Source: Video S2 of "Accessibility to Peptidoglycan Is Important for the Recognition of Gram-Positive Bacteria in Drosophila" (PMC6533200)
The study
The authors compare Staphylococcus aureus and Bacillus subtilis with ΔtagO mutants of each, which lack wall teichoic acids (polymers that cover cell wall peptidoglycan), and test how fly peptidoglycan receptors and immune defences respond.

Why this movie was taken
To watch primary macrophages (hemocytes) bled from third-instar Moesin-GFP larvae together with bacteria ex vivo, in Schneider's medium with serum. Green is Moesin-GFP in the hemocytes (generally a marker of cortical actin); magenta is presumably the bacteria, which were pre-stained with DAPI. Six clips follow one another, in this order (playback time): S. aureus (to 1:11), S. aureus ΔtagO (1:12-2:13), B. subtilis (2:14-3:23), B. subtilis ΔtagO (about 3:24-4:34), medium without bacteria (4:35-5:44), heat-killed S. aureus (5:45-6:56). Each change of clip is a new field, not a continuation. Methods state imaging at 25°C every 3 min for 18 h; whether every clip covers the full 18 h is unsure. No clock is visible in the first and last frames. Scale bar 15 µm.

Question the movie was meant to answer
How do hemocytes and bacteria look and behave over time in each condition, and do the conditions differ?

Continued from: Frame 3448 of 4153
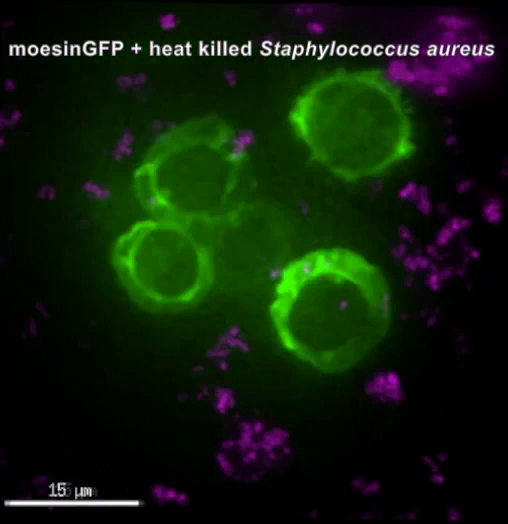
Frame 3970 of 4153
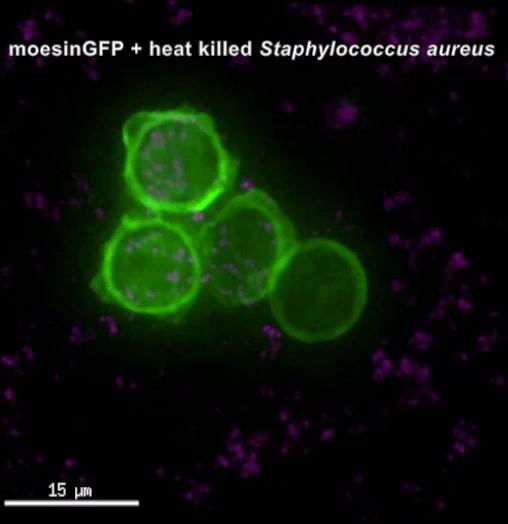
Three clustered hemocytes are probably taking up heat-killed *S. aureus*: discrete spots of 1 µm or less, the size of single cocci, accumulate within their Moesin rings, first in the cell that earlier held the cluster at its margin (from roughly five to over twenty), later in its two neighbours. The dim fifth cell is now confirmed as one of these. No cup is seen closing, so bacteria on the surface or dye in lysosomes remain possible. All three keep ruffling, so uptake has not stopped their actin.

The crescent-bearing hemocyte does the opposite. It loses its ruffles and spots, becomes a smooth sphere that shrinks from about 13 to 11 or 12 µm with a dimming rim, and comes to rest against the cluster, so its early contacts were not lasting capture.

The spiky cell extends fine processes, then probably bursts. Its cortex and interior are still brightly labelled when all its Moesin-GFP vanishes at once, and a DAPI-channel body with a core about 2 µm wide and a dimmer halo is left near the cell's centre. The body stays there and slowly brightens. Sudden loss of all GFP with a fixed remnant fits membrane rupture exposing the nucleus to dye better than detachment, which would carry the nucleus away. Killed bacteria therefore do not guarantee survival.

Bacteria outside dim without growth, which weakens my earlier dye-dilution readings.

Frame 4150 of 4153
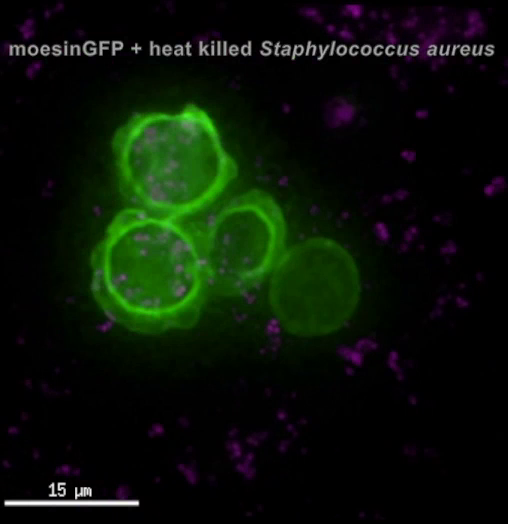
Two of the clustered hemocytes keep their heat-killed *S. aureus* cargo to the end of the clip. Spots of about 1 µm stay inside their Moesin rings while folds outside keep changing, which favours phagosomes over loosely attached bacteria. In one cell they surround a spot-free centre, possibly the nucleus. No spot visibly shrinks, so digestion is not shown. The third cell tightens its ring to about 7 by 8 µm and leaves several spots outside it, weakening my uptake reading there.

The smooth hemocyte loses its cortical rim, leaving evenly spread Moesin-GFP. Moesin has probably detached from a failing actin cortex, perhaps as energy or signalling fell. Retained GFP and an unstained nucleus argue against rupture, though a focus shift could contribute.

Clusters remain outside, so clearance is incomplete. Across conditions, hemocyte fates differ, but so few cells cannot show that wall teichoic acids caused this.

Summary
Hemocytes capture bacteria by binding them, wrapping actin-driven membrane around them and degrading them in phagosomes. Here, Moesin-GFP shows cortical remodelling, but no cup is seen closing. Times are playback.

- Wild-type *S. aureus*: both cells ruffle, appear to hold clumps by 0:24, then lose their cortex by about 0:34, probably dying; granular DAPI-positive masses slowly brighten in their place.
- *S. aureus* ΔtagO: three cells are soon crowded by bacteria (from 1:12) and probably take some up. They become immobile, lose their cortex together (by 1:40), and their nuclei then stain with DAPI one after another (1:42-1:45).
- Wild-type *B. subtilis*: one cell grips a 15 µm chain (2:15) but stalls by 2:36; the chain later kinks, and the other cell keeps a rod within its outline. Both cells keep dimming Moesin outlines to the end.
- *B. subtilis* ΔtagO: the bacteria are swollen and aggregated. The hemocytes spread, move and gather small DAPI-positive spots (by 4:17), meet whole bacteria only briefly for most of the clip, and stay alive.
- No bacteria (4:35-5:44): the hemocytes spread and ruffle anyway, then become smoother and brighter late on.
- Heat-killed *S. aureus* (5:45-6:56): two clustered cells keep coccus-sized cargo, one cell becomes a smooth sphere and another probably bursts (6:13).

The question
The movie answers this partly. The conditions look different: cortical loss in all cells with both live *S. aureus* strains (frames 712, 982, 1333), stalled engulfment with wild-type *B. subtilis* (1558, 2044), continued motility with its ΔtagO mutant (2566, 2755), spreading without bacteria (2908) and retained cargo with heat-killed *S. aureus* (3970, 4150). Loss of every cell with live *S. aureus*, but survival of several with killed bacteria, hints that living *S. aureus* does the harm. The hint is weak, because one cell also probably bursts and another loses its cortical rim beside killed bacteria. An effect of wall teichoic acids on recognition is not shown. Each condition has only two to five cells, bacterial load and clumping differ, ΔtagO changes *B. subtilis* shape, and single planes cannot prove uptake. Clearance is not seen in any condition.

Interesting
1. Death in stages. With *S. aureus* ΔtagO, cortical Moesin fades in all three cells in step before any nucleus stains; the nuclei then light up one by one and do not fragment. This could mean cytoskeletal collapse, or GFP quenched by acidified medium, followed by lytic permeability. The spiky cell beside killed bacteria instead loses all its GFP at once. I am confident of the order, less of the mechanism. Test with propidium iodide, a pH-insensitive Moesin reporter, caspase reporters and toxin-deficient bacteria.

2. Stalled engulfment of a long chain. The hemocyte masses Moesin along a *B. subtilis* chain about as long as itself, then stops remodelling, while the chain slowly kinks without growing. Mammalian macrophages hold long fungal filaments in similarly stable actin cuffs around unclosed phagosomes [PMC5897098]. Prey length may exceed the cell's membrane or actin supply. Confidence is moderate, since the chain could lie on top. Test with z-stacks, antibody labelling of exposed bacteria only, and chains of different lengths.

3. A smooth hemocyte that keeps its GFP. Beside heat-killed *S. aureus*, one cell loses its ruffles and then its cortical rim, yet retains even Moesin-GFP. Moesin may be inactivated and released while the membrane stays intact. Confidence is low to moderate, from one cell. Test with an ATP sensor, a separate actin reporter, phospho-Moesin staining and a permeability dye.

